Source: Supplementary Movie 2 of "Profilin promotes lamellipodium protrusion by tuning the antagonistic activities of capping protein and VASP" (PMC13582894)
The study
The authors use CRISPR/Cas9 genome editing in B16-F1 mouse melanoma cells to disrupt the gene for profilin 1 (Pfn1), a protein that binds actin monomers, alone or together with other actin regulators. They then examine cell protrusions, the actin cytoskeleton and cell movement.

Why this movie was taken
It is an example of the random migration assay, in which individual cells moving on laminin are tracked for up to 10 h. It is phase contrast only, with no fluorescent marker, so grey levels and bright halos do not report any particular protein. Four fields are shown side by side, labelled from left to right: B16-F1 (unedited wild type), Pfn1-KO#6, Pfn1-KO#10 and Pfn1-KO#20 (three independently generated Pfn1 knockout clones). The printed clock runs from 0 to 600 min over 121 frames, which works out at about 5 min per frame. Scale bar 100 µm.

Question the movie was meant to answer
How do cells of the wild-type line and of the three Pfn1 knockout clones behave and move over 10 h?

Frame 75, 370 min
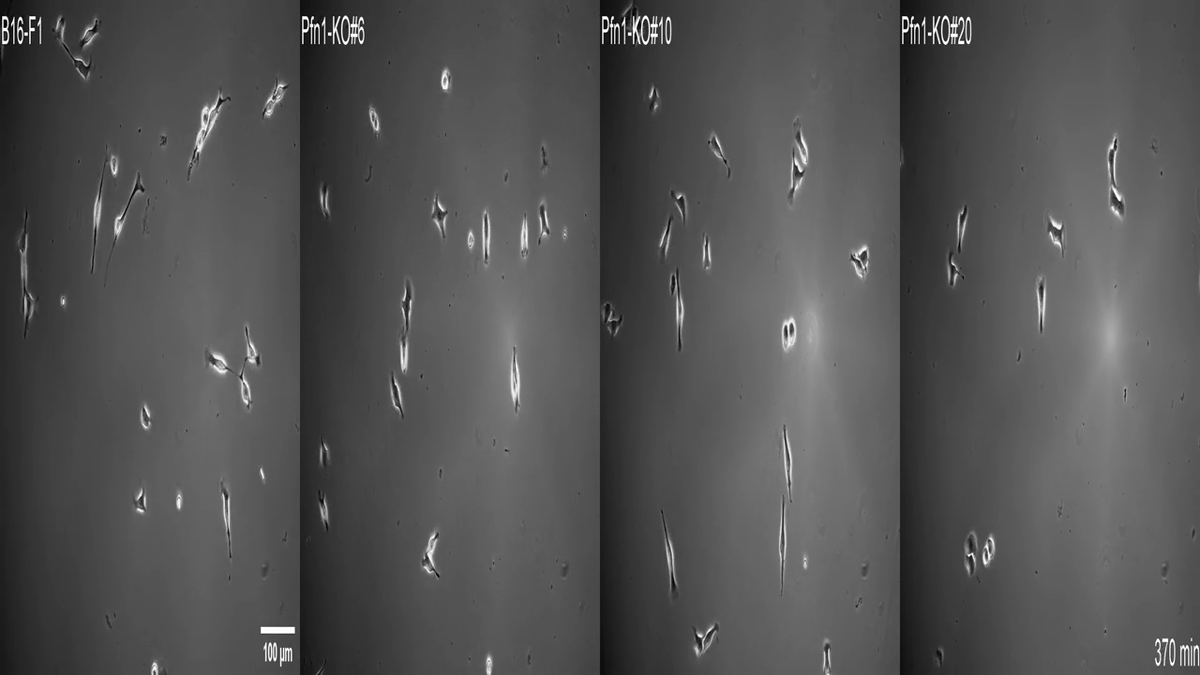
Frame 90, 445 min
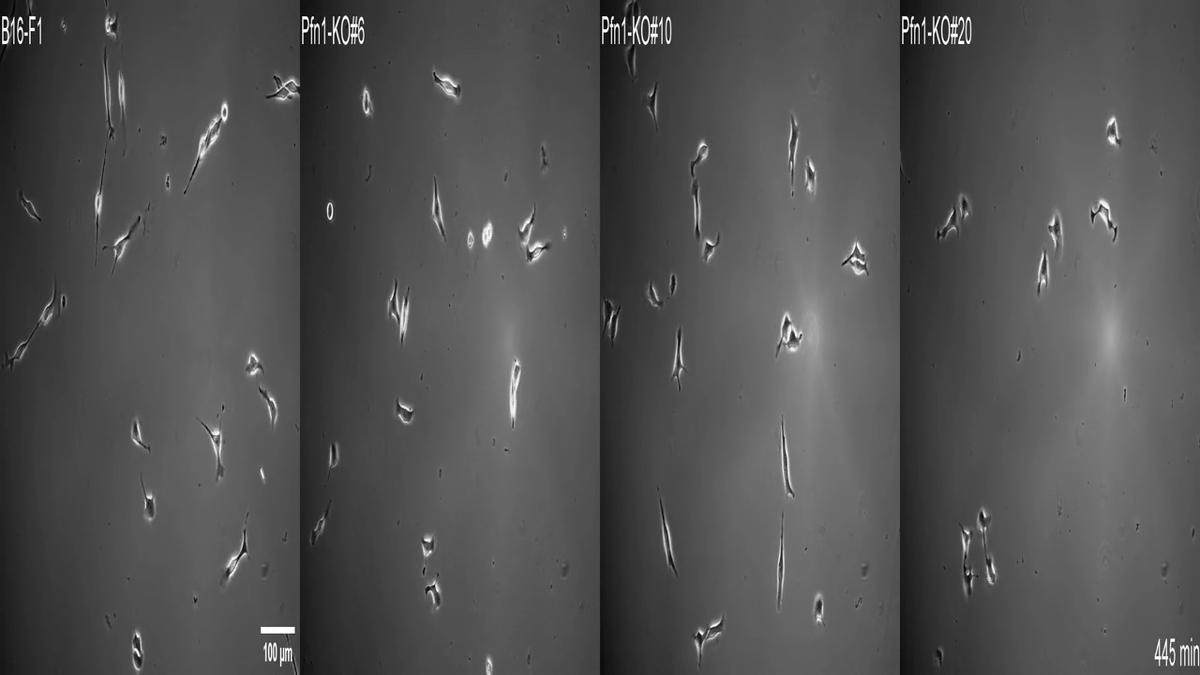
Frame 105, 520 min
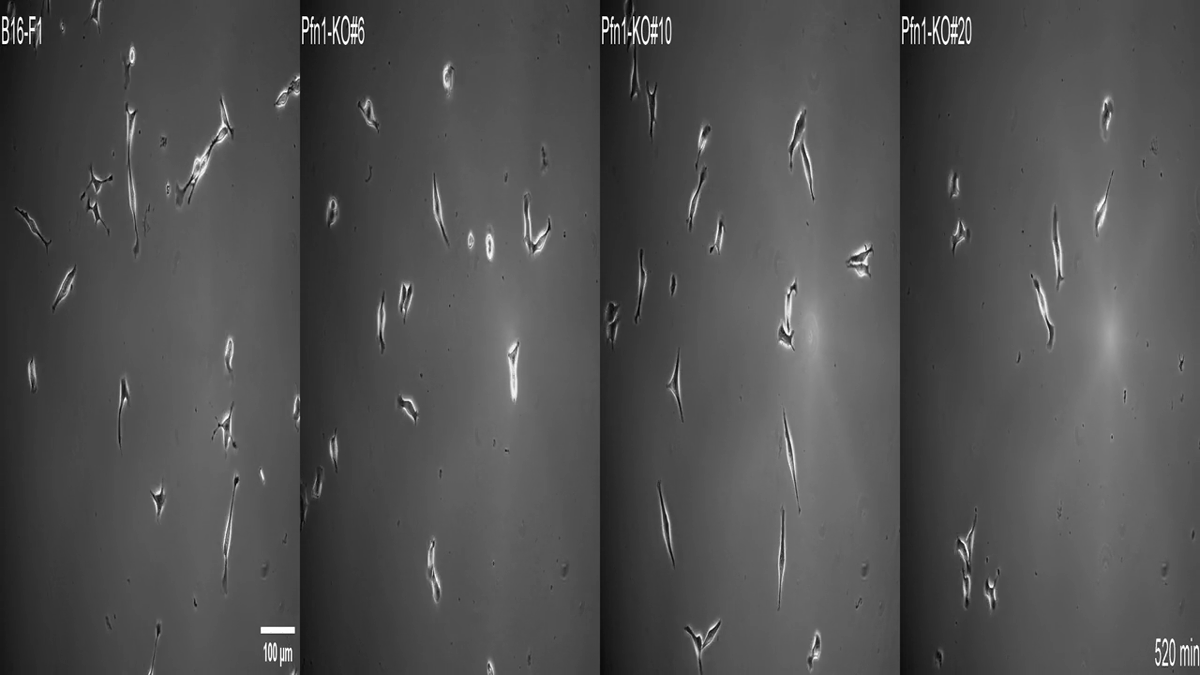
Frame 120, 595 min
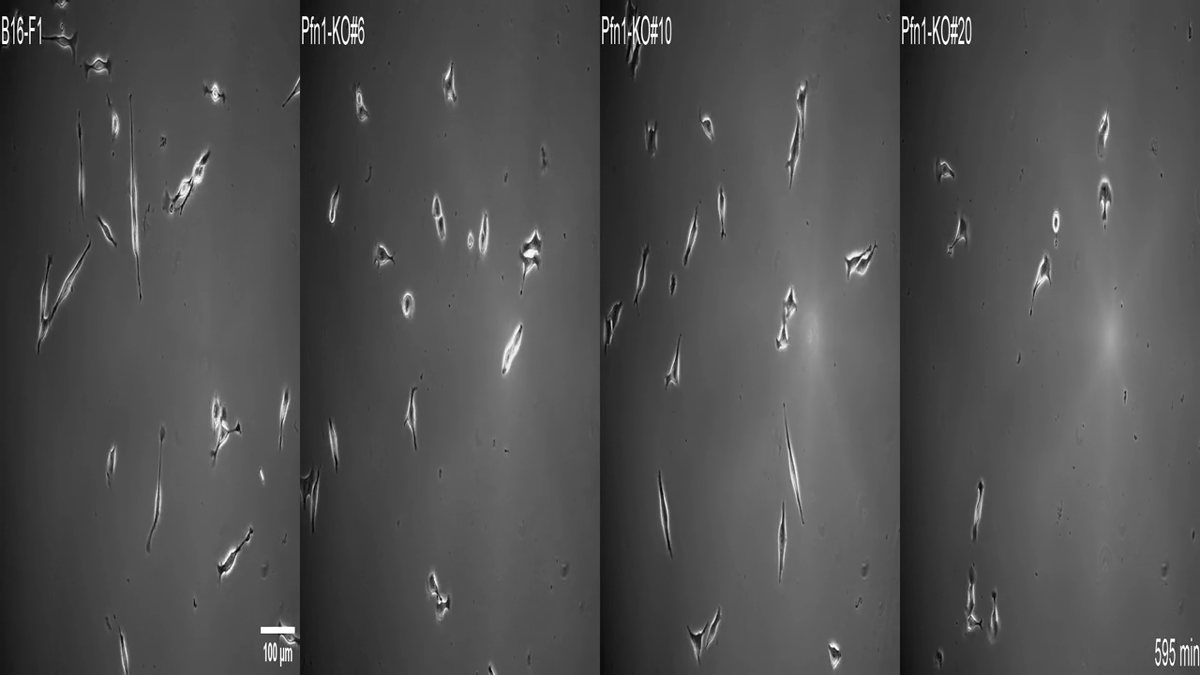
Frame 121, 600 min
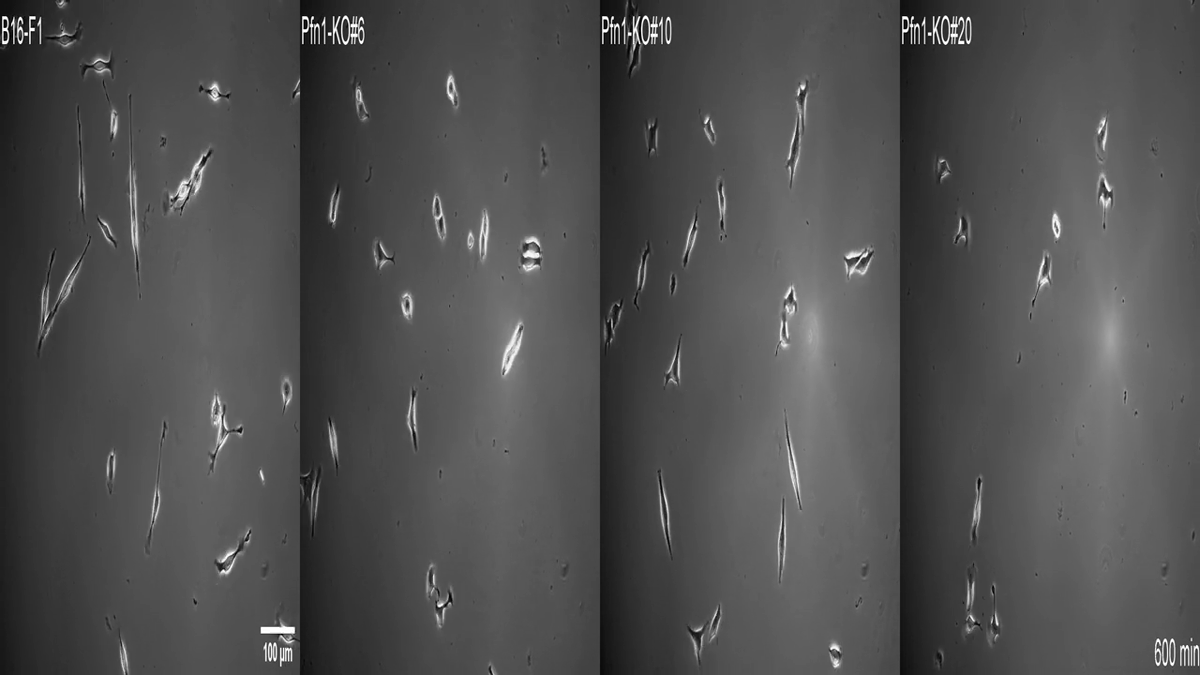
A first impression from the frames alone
Possible furrow regression: a two-lobed knockout cell becomes one round body and respreads with two dark bodies. Frames and notes: the cell is two-lobed at 440-460 min, looks like one round body from about 470 min, stays round for well over an hour, and respreads from about 570 min as one outline with two dark bodies. The long rounded period is also unusual beside other divisions here, whose daughters respread much sooner. Established knowledge: profilin supports formin-driven actin assembly in cytokinetic furrows. Inference: late furrow failure giving a binucleate cell. Overlapping daughters remain a serious alternative.

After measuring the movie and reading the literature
Two divided knockout cells re-round; failure unproven
In one melanoma clone lacking profilin 1, two of seven dividing cells split into two lobes and then drew back into a single compact body for about one and a half to three hours, but the unlabelled images cannot show whether division failed or two daughters simply stayed pressed together.

What cannot be decided comes first: nothing marks membranes or nuclei, so whether these divisions failed is untested, and so is any causal role of profilin.

The first reader's description holds. In the Pfn1-KO#6 field a cell rounds up at about 420 min, is two-lobed by 440 min and at 450-455 min shows two dark lobes divided by a crisp bright line. Instead of flattening, the lobes draw together: line contrast falls from 113 to 50 grey levels and then cannot be measured, while the footprint shrinks from 844 to about 500-610 pixels and brightness rises again. The cell stays one bright, turning body until about 560 min, then respreads as one outline with two dark bodies.

It is not unique. Rechecking a track I had left unexamined showed a second KO#6 cell that furrows at 255 min, has a clear septum to 280 min, becomes one compact outline by 285 min and stays so for about 180 min. The count in this movie is 2 of 7 KO#6 divisions against 0 of 5 wild type, 0 of 5 KO#10 and 0 of 3 KO#20. Six more KO#20 divisions in Movies 7 and 8 gave none, with one weaker look-alike that spread promptly. Two of seven against none of thirteen could be chance, and the clone with most multinucleated cells, #20, did not do it, so neither clone nor genotype specificity is shown.

The later frames lean towards daughters rather than regression. The focal body repeatedly shows two dark spots, and an internal bright line returns at the end, as between known neighbouring daughters. The second cell keeps one outline with two dark bodies for over an hour, which fits a binucleate cell, but then looks like a crescent with a separate round body. A wild-type pair merges optically for about half an hour and is two cells again, and a KO#10 pair shares a convex outline before being plainly two. The focal mother had also been poorly spread for hours. I favour slowly spreading daughter doublets (about 60%) over regression (about 30%).

If regression did occur it would be expected. The paper reports 2.1% multinucleated wild-type cells and 6.3%, 11% and 34% in clones #6, #10 and #20 (Supplementary Fig. 5). PMC9813376 saw cytokinesis failure live in Profilin 1 knockout RPE1 cells, 3 of 42 mitoses against 0 of 127 in wild type. What remains is a long compact phase after furrowing in two cells. Chromatin and membrane labels with longer filming, in wild type and every clone, would decide it.

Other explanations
(1) Furrow regression to a binucleate cell, about 30%, in one or both cells. For: deep lobes then septum loss, single convex outline, one outline on respreading; KO#6 is 6.3% multinucleated against 2.1% in WT. Against: convex outline is not diagnostic (a KO#10 pair, later two cells, scored solidity 0.97-0.98 for five frames); double appearance returns in both cells; no nuclear marker; 2 of 7 failures would be high for a clone with 6.3% multinucleated cells, though numbers are tiny. (2) Sick, light-stressed or poorly attached cells, about 10%, able to coexist with either outcome. For: focal mother spread poorly; some WT cells in Movie 8 also show long compact phases. Against: two cells well apart in the field did it at different times (from 285 and 465 min), both after a furrow, while neighbours spread. (3) Chance clustering in KO#6: 2 of 7 against 0 of 13 in the other three Movie 2 fields gives Fisher one-sided p about 0.11 (21/190, calculated by hand, post hoc), so clone or genotype specificity is not shown.

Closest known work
PMC9813376 (opened, passages): nearest. Profilin 1 knockout RPE1 cells filmed in phase contrast; cytokinesis failure in 5 of 66 PFN1+/- and 3 of 42 PFN1-/- mitoses, 0 of 127 WT; less furrow F-actin. Same: live division defects on profilin 1 loss. Differs: cell type, failed mitotic rounding; I found no long compact phase after furrowing in the passages read. PMC13582894 (source, opened): same clones, multinucleation counted in fixed cells only. Böttcher 2009, EMBO J (Pfn1 required for abscission in chondrocytes): known only as cited in PMC9813376; not found, not opened. Left as new: the compact phase of about 95 and 180 min after furrowing, in two cells.

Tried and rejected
My first report said no other pair re-rounded; that was wrong. The unexamined 23-frame track is a second such cell, and the row I had counted as a KO#6 division at x366 f91 is the same cell later. I also added one WT division (x282, f49), whose daughters stay in contact but flatten. Rejected tests: footprint of one sphere versus two (re-rounded body about 500-610 px against a mitotic mother of about 380-400 px fits either a flatter cell or a doublet); convex outline as proof of fusion (known pairs score the same); septum tracking after f94 (outer-edge detections). Profilin dose: against a simple dose effect, the clone with most multinucleation (#20) showed no long re-rounding in 9 divisions over three movies.

